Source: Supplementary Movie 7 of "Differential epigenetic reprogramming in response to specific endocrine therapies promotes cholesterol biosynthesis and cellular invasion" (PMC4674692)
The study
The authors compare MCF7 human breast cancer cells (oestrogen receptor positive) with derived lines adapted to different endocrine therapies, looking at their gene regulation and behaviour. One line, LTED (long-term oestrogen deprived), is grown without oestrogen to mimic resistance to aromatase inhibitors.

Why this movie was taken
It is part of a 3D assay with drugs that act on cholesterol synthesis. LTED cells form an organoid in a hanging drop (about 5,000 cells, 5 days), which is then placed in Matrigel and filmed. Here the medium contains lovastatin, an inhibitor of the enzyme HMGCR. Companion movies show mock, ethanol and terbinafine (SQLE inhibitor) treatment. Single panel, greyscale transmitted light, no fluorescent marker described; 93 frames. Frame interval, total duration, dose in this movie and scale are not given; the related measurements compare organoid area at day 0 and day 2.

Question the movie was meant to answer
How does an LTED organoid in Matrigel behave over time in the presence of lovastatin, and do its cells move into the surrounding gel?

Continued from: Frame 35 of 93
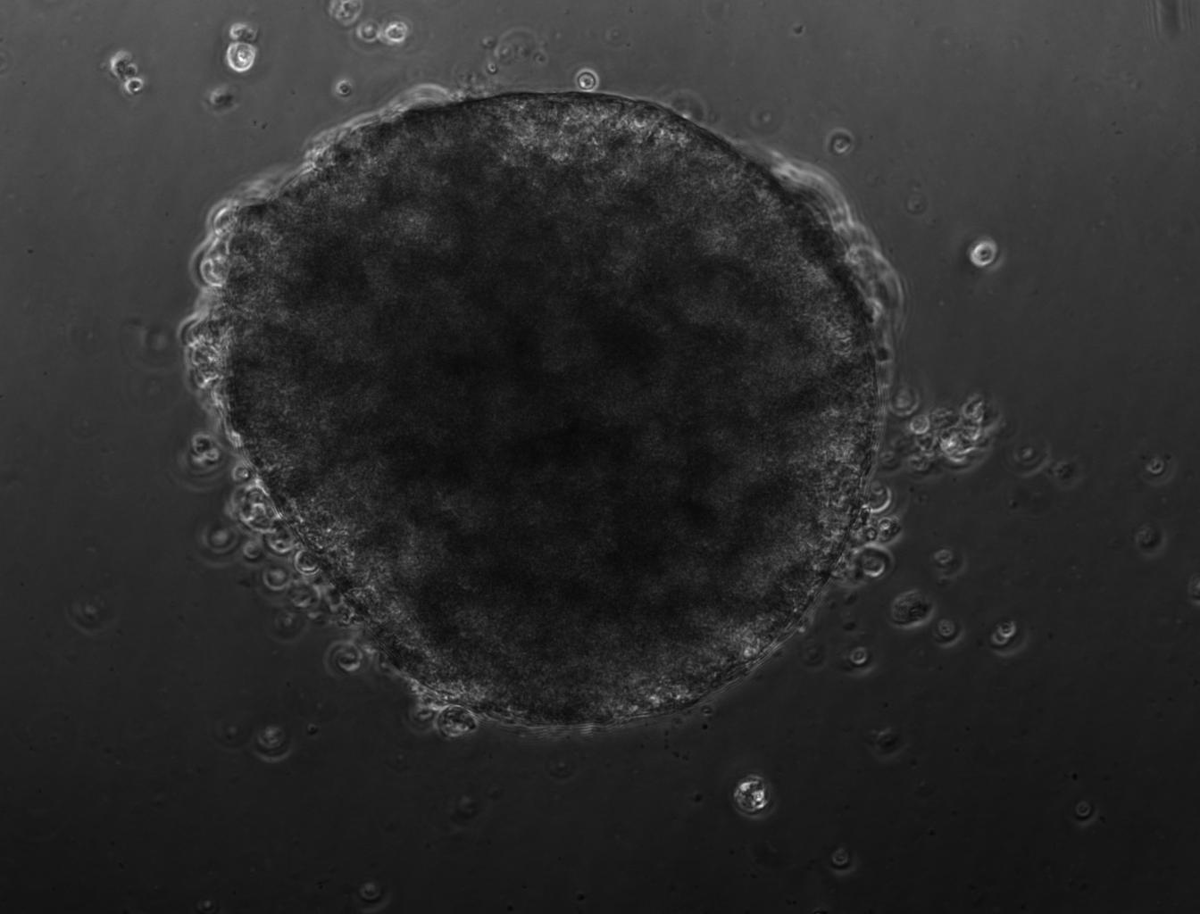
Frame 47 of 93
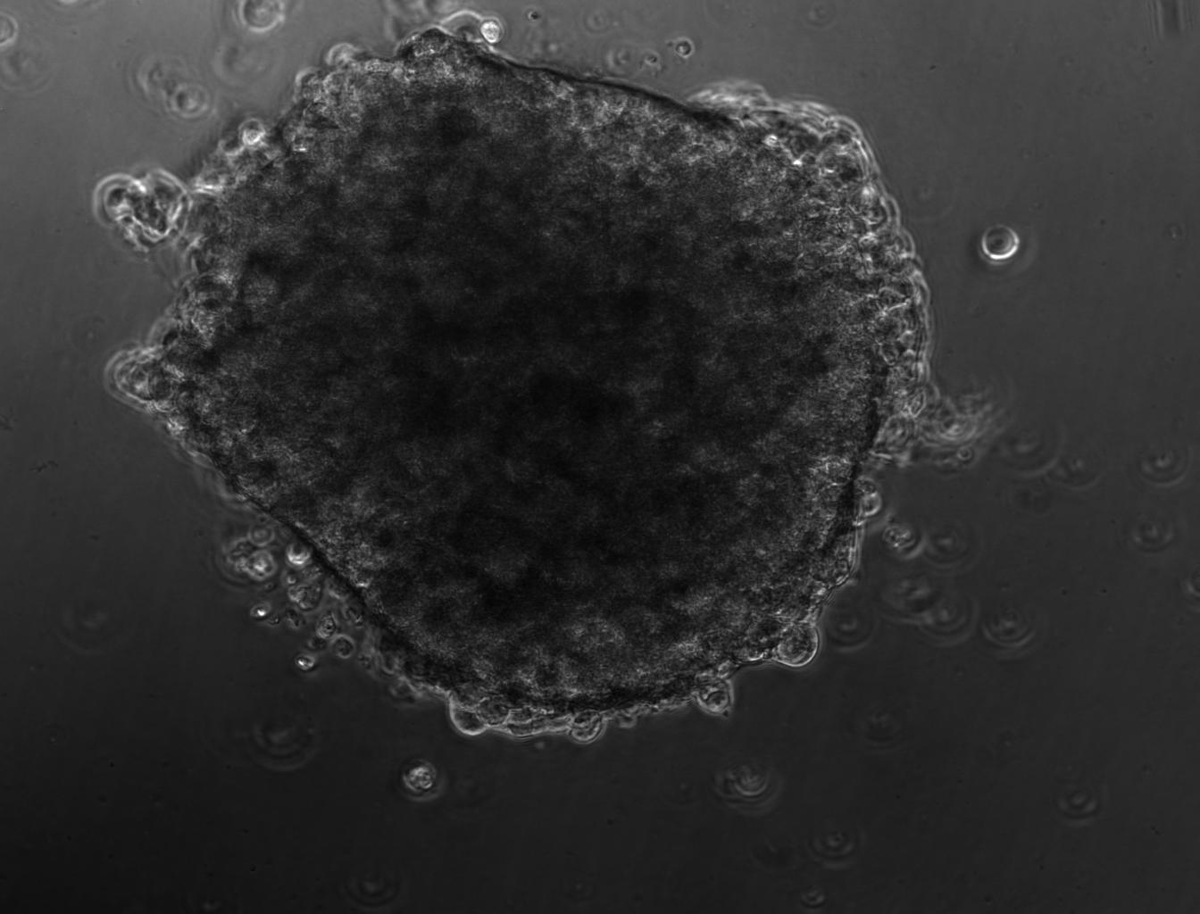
The organoid is breaking its round form and moving outward as multicellular groups. Cells on the left shoulder swell into a broad lobe by frame 41, which becomes a knobbly bud joined to the body by a narrow neck; a second bud grows just below it. The upper-right flank advances as a band of rounded cells and reaches the large loose clump, which stays nearly in place. Smaller lobes also appear at the lower pole.

A focus change around frame 43 sharpens cell detail, but cannot explain this change of outline. The lobes I left open earlier now look largely cellular, making fluid domes less likely as the main cause. Between them, the top and lower-left edges stay straight and smooth, perhaps held by intact junctions and actomyosin while neighbouring patches yield.

Cell-cell cohesion persists in blunt fronts, so this resembles early collective entry into gel, though extrusion of dying cells could contribute. Lovastatin has not prevented outward movement; whether it slows it needs the controls.

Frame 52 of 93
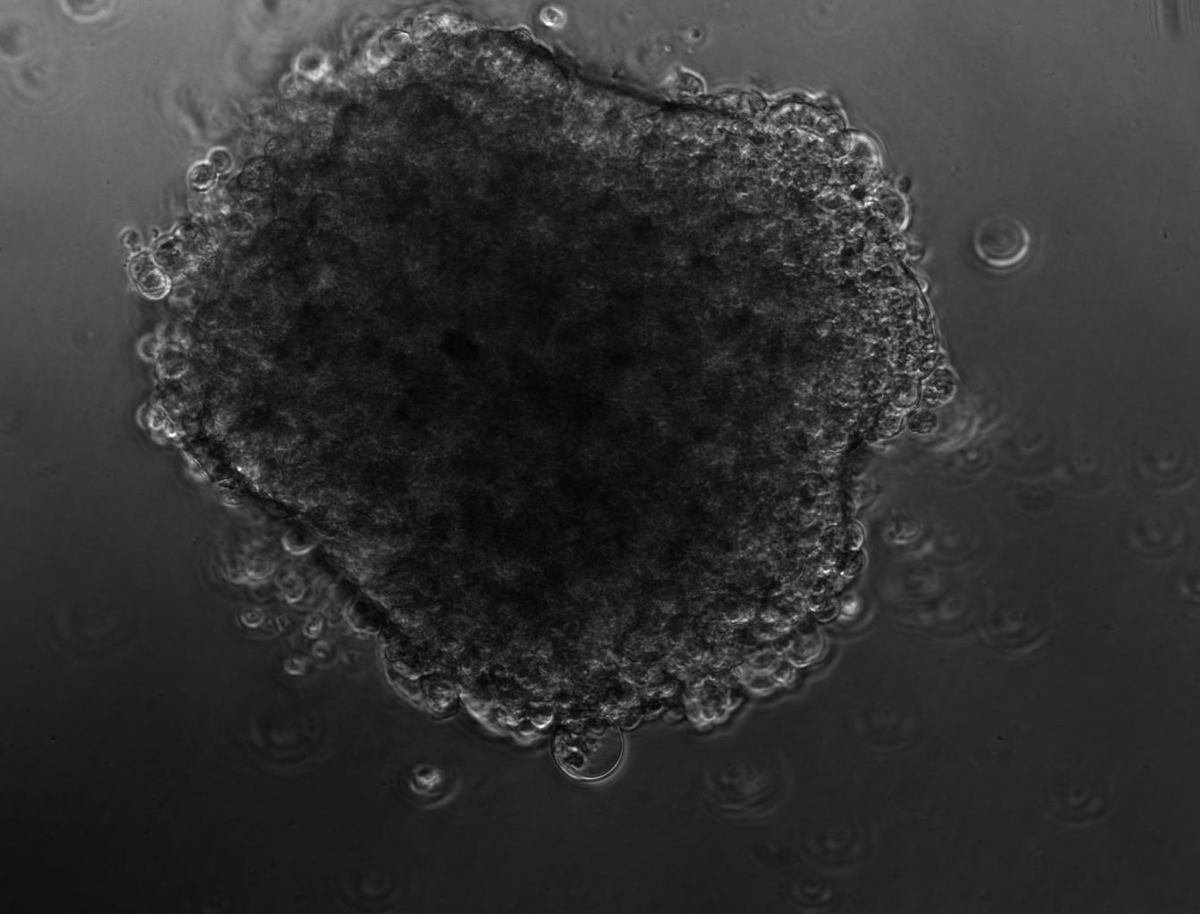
The organoid's margin is loosening into rounded cells while its outline stays lobed. The necked left-shoulder bud does not advance: it settles back against the body, then resolves into a cluster of separate round cells with small satellites. The pointed bud below spreads into a low row. This weakens my reading of those buds as early collective entry into the gel. Partial loss of cadherin contacts, strong cortical contraction or early death could all round cells this way; a focus shift around frame 50 makes them look more distinct.

Elsewhere the front does gain ground. The upper-right flank pushes cells against the loose clump, leaving a notch beneath, and the lower rim thickens into a nearly continuous band of lobes. The smooth lower-left edge still holds, so restraint remains uneven. A clear sphere about twice as wide as the neighbouring cells swells from the lower pole, with granular bodies to one side. It could be a greatly swollen dying cell or a fluid-filled pocket enclosing cell fragments. The mock-treated organoid carries similar large clear spheres, so it is no sign of lovastatin.

I see no spindle cells or strands. Lovastatin could contribute to rounding by depleting prenylated Rho and Rac, but this movie cannot show that.

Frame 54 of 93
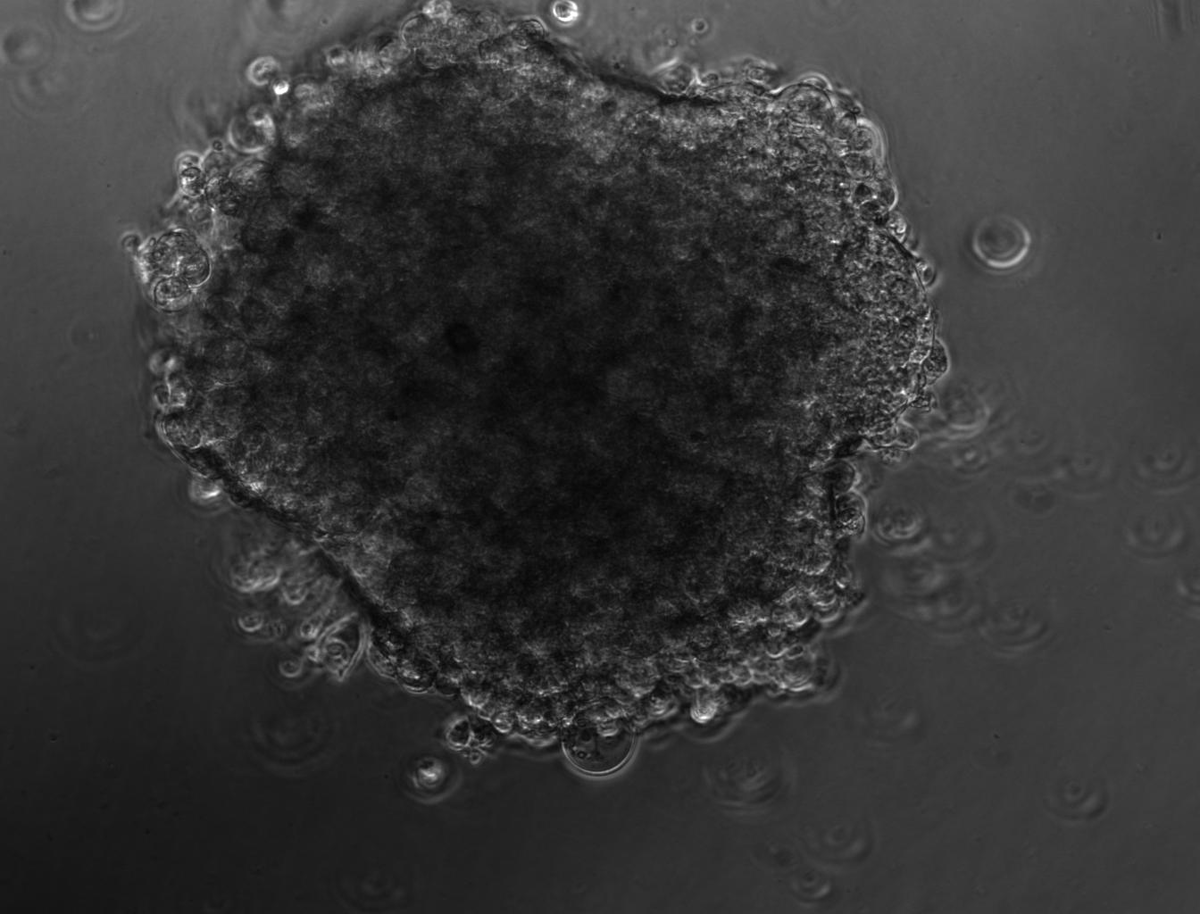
The organoid is turning over its surface rather than advancing: its overall span barely changes, while rim cells continue to round up, swell and separate.

On the left shoulder, the small round cells do not disperse. They enlarge into a compact ball packed with round profiles, which could be a cell cluster held by remaining cadherin contacts or a dying cell crowded with blebs or vacuoles. Below the lower pole, a small ragged clump now lies just off the margin, consistent with extrusion or fragmentation of a dying cell. The large clear sphere persists. Several granular bodies show inside it at frame 53 before rim cells partly cover it, so it may hold cell fragments and not just fluid; whether it is one swollen cell or a vesicle around several remains open.

Along the previously smooth lower-left edge, a pointed, streaky projection now reaches among the loose cells. It could be a protruding cell or stretched debris, and one appearance cannot establish invasion. Free cells beyond the right flank barely move, so little new outward push is evident. Lovastatin toxicity is possible but untested here.

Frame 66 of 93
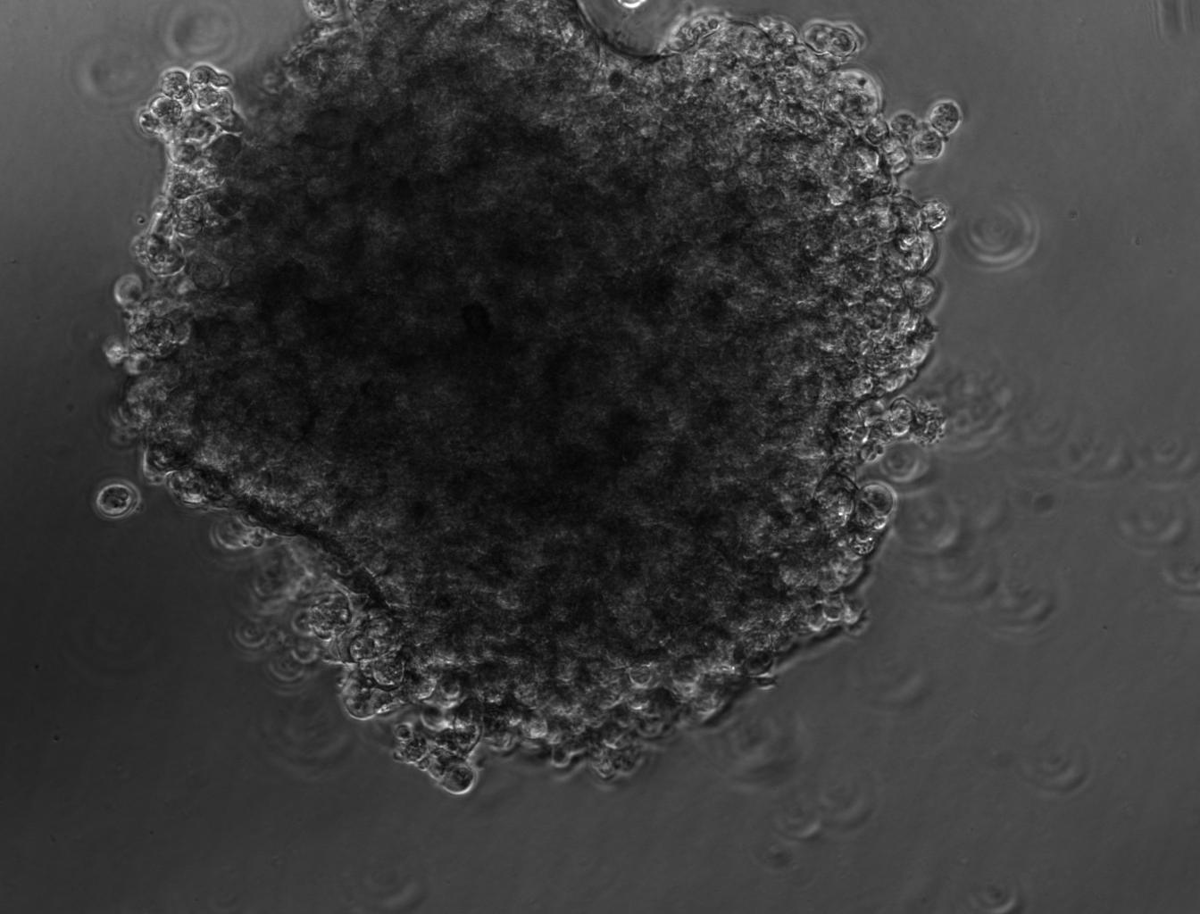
The organoid keeps spreading while its rim loses cohesion. Its projected area grows by roughly a tenth although its width hardly changes, because its two upper shoulders fill out toward and beyond the edge of the field, leaving a smooth notch between them. Elsewhere more surface cells round up and bead outward. On the left shoulder, the compact ball opens into separate round cells that build into a knobbly cluster, so it was a cell group rather than one blebbing cell.

At the left corner, one round cell works free and ends about a cell diameter from the margin. Weakened cadherin adhesion could release it, whether through extrusion, death or amoeboid movement; the absence of an elongated front favours shedding over mesenchymal invasion.

Clear spheres at the lower pole and upper-right shoulder, each enclosing granular or rounded bodies, lose their walls between frames 60 and 61 and shrink to granular remnants. That looks like rupture of swollen, dying cells or fluid-filled vesicles. The lower-left streak does not persist, weakening its reading as a protrusion. That edge stays smooth but now curves inward between bulging neighbours, suggesting local restraint. Blurred loose cells beyond the lower-right flank shift inward by about a cell diameter, as if gel there is being pulled, though focal drift could contribute. Lovastatin's role remains unproven.

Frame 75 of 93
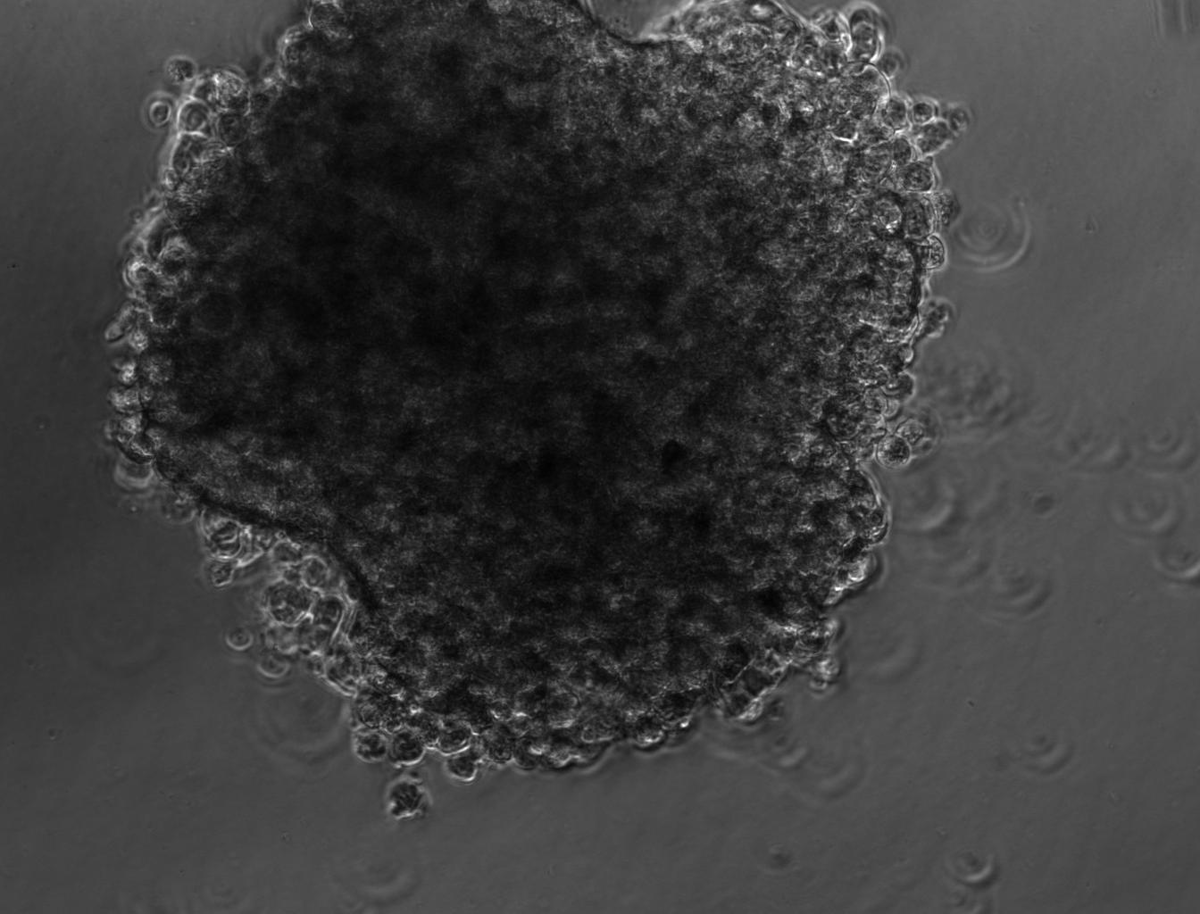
The organoid keeps exchanging cells at its rim without gaining ground: the edge stays beaded with rounded cells, yet the overall span barely changes, so loosened cells are not spreading into the gel.

The round cell that was free at the left corner drifts back and touches the margin by about frame 71, after which I cannot separate it from its neighbours. That weakens my reading of it as simply shed; it may have crawled back, re-formed cadherin contacts, or been carried by gel or a tether.

At the lower pole, a small group bulges out, then thins to leave one granular, ragged cell standing just off the rim from about frame 72. It stays put, which favours extrusion or death over migration. The left-shoulder cluster settles into a broader mound, with two cells barely separate from it.

The inward-curved lower-left edge persists, its hollow packed with round cells. No spindle cells or strands form. Impaired prenylation could keep cells rounded, but the drug's role remains untested here.

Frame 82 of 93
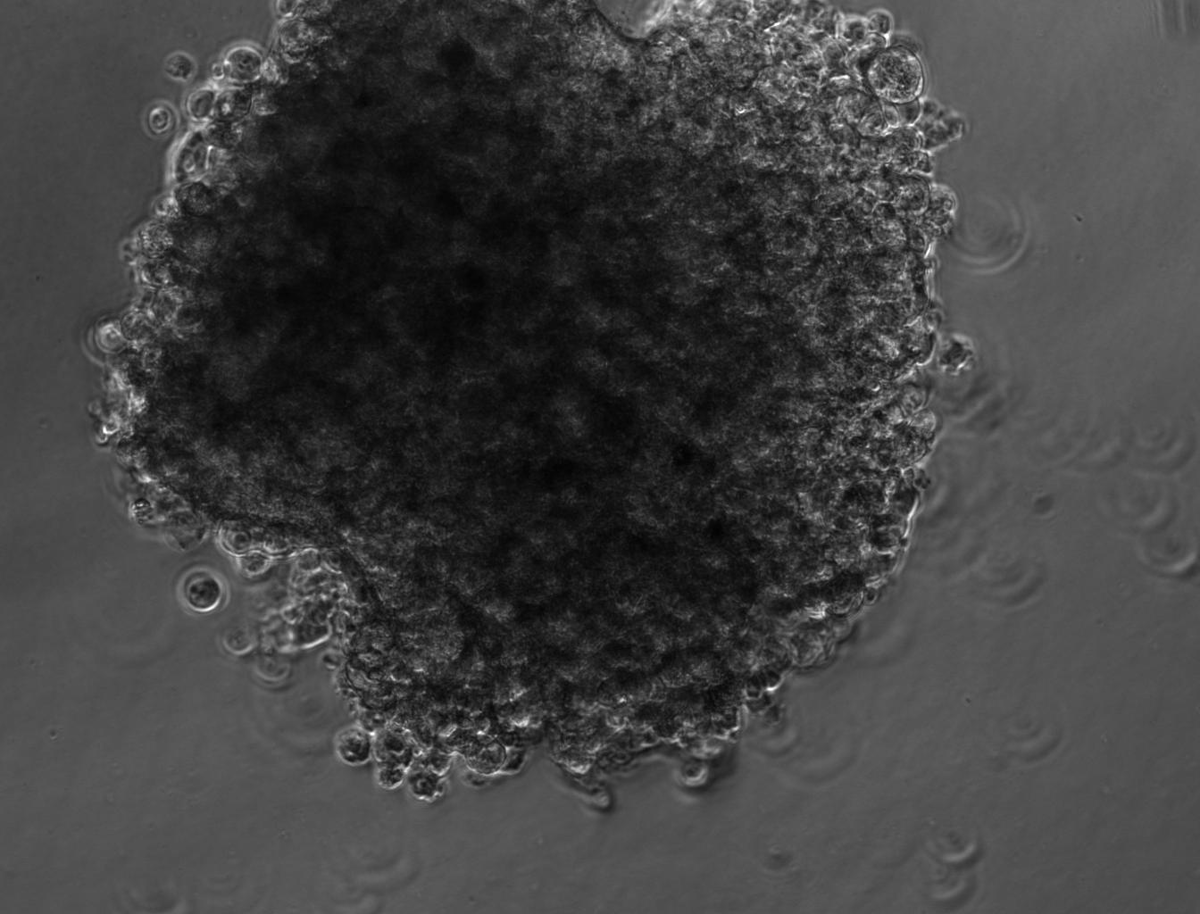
The organoid is still shedding single round cells, while its lower-right flank gains a little ground as a broad front. By frame 79 a cell has left the lower-left rim. It then drifts slightly outward as a smooth, halo-ringed sphere, and a smaller granular cell stands off the right flank from about frame 81. Weak cadherin contacts could let both go; with no leading process visible, extrusion or passive release is likelier than mesenchymal crawling. The two loose cells at the left shoulder hardly move.

The lower-right flank advances by roughly a cell diameter or more and fills its notch, so cohesive outward pushing continues locally. At the left corner a ragged tip becomes a thin finger at frame 81 and is gone by 82; short hooked projections now curl from the lower rim. These may be brief protrusions or stretched debris, not sustained strands. A large granular sphere appears at the upper-right shoulder, perhaps a swollen cell.

The lower-pole ragged cell is no longer distinct among round neighbours, weakening my reading that it was fixed in place. Lovastatin's contribution remains unresolved.

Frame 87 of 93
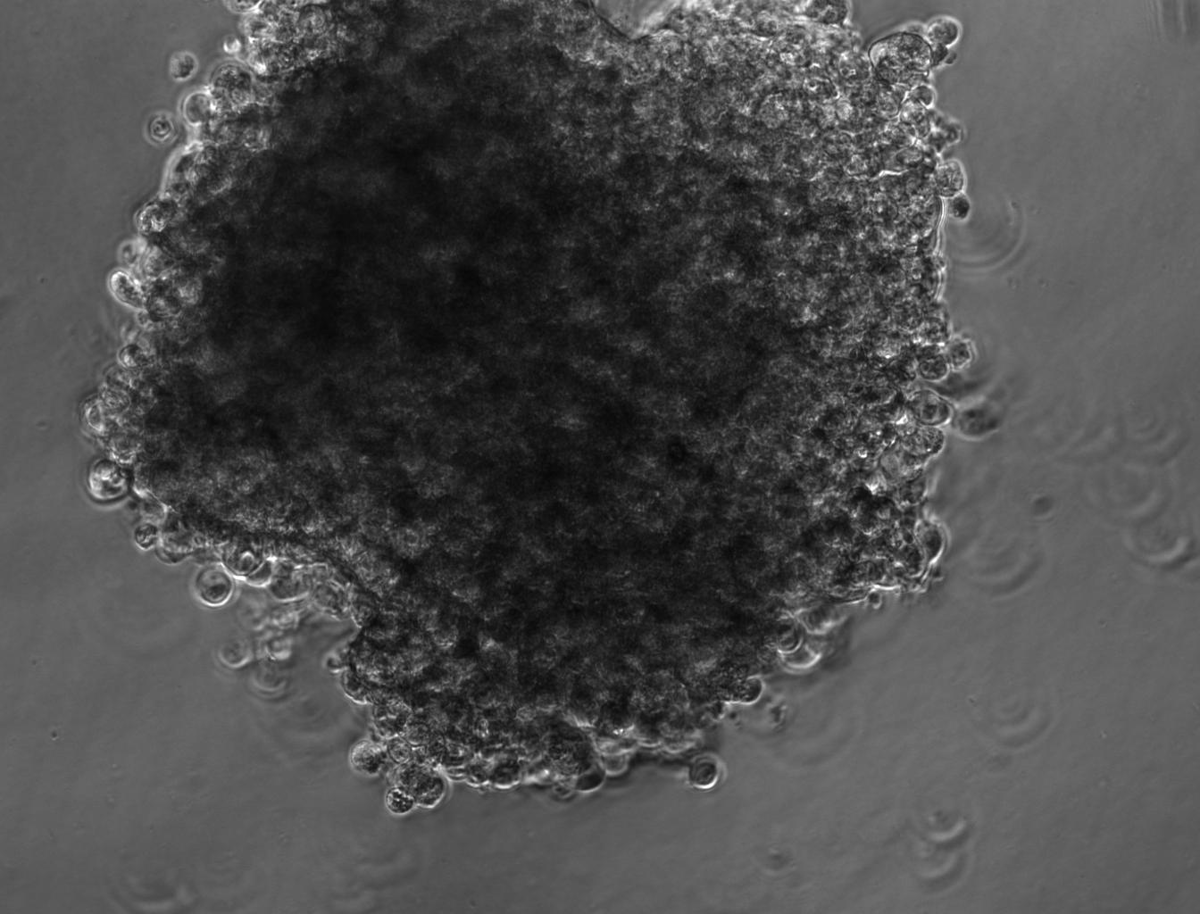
The organoid is recapturing loosened cells about as readily as it releases them, so its beaded surface turns over with only slight net outward gain. The halo-ringed cell beyond the lower-left rim drifts back while nearby rim cells bulge toward it, and they touch from about frame 84. The right-flank granular cell stays nearly put as the rim swells to meet it. My earlier reading of both as shed was therefore too strong; residual cadherin contact or the confining gel could keep them close. Meanwhile a second, blurred cell comes to lie beside the rim just below the granular one by frame 86, apparently at another depth, and a round cell stands free off the lower-right rim in the same frame.

At the left corner, what appears to be one round cell slides along the margin by roughly two cell diameters, suggesting rim cells, or the surface carrying them, can move sideways without entering the gel.

The lower-right flank becomes angular, one corner pushing out while the edge below draws in, so its advance is uneven. The hooked lower projections shorten or vanish, arguing against sustained strands. Lovastatin plainly leaves some surface movement intact, but whether it limits invasion remains unresolved.

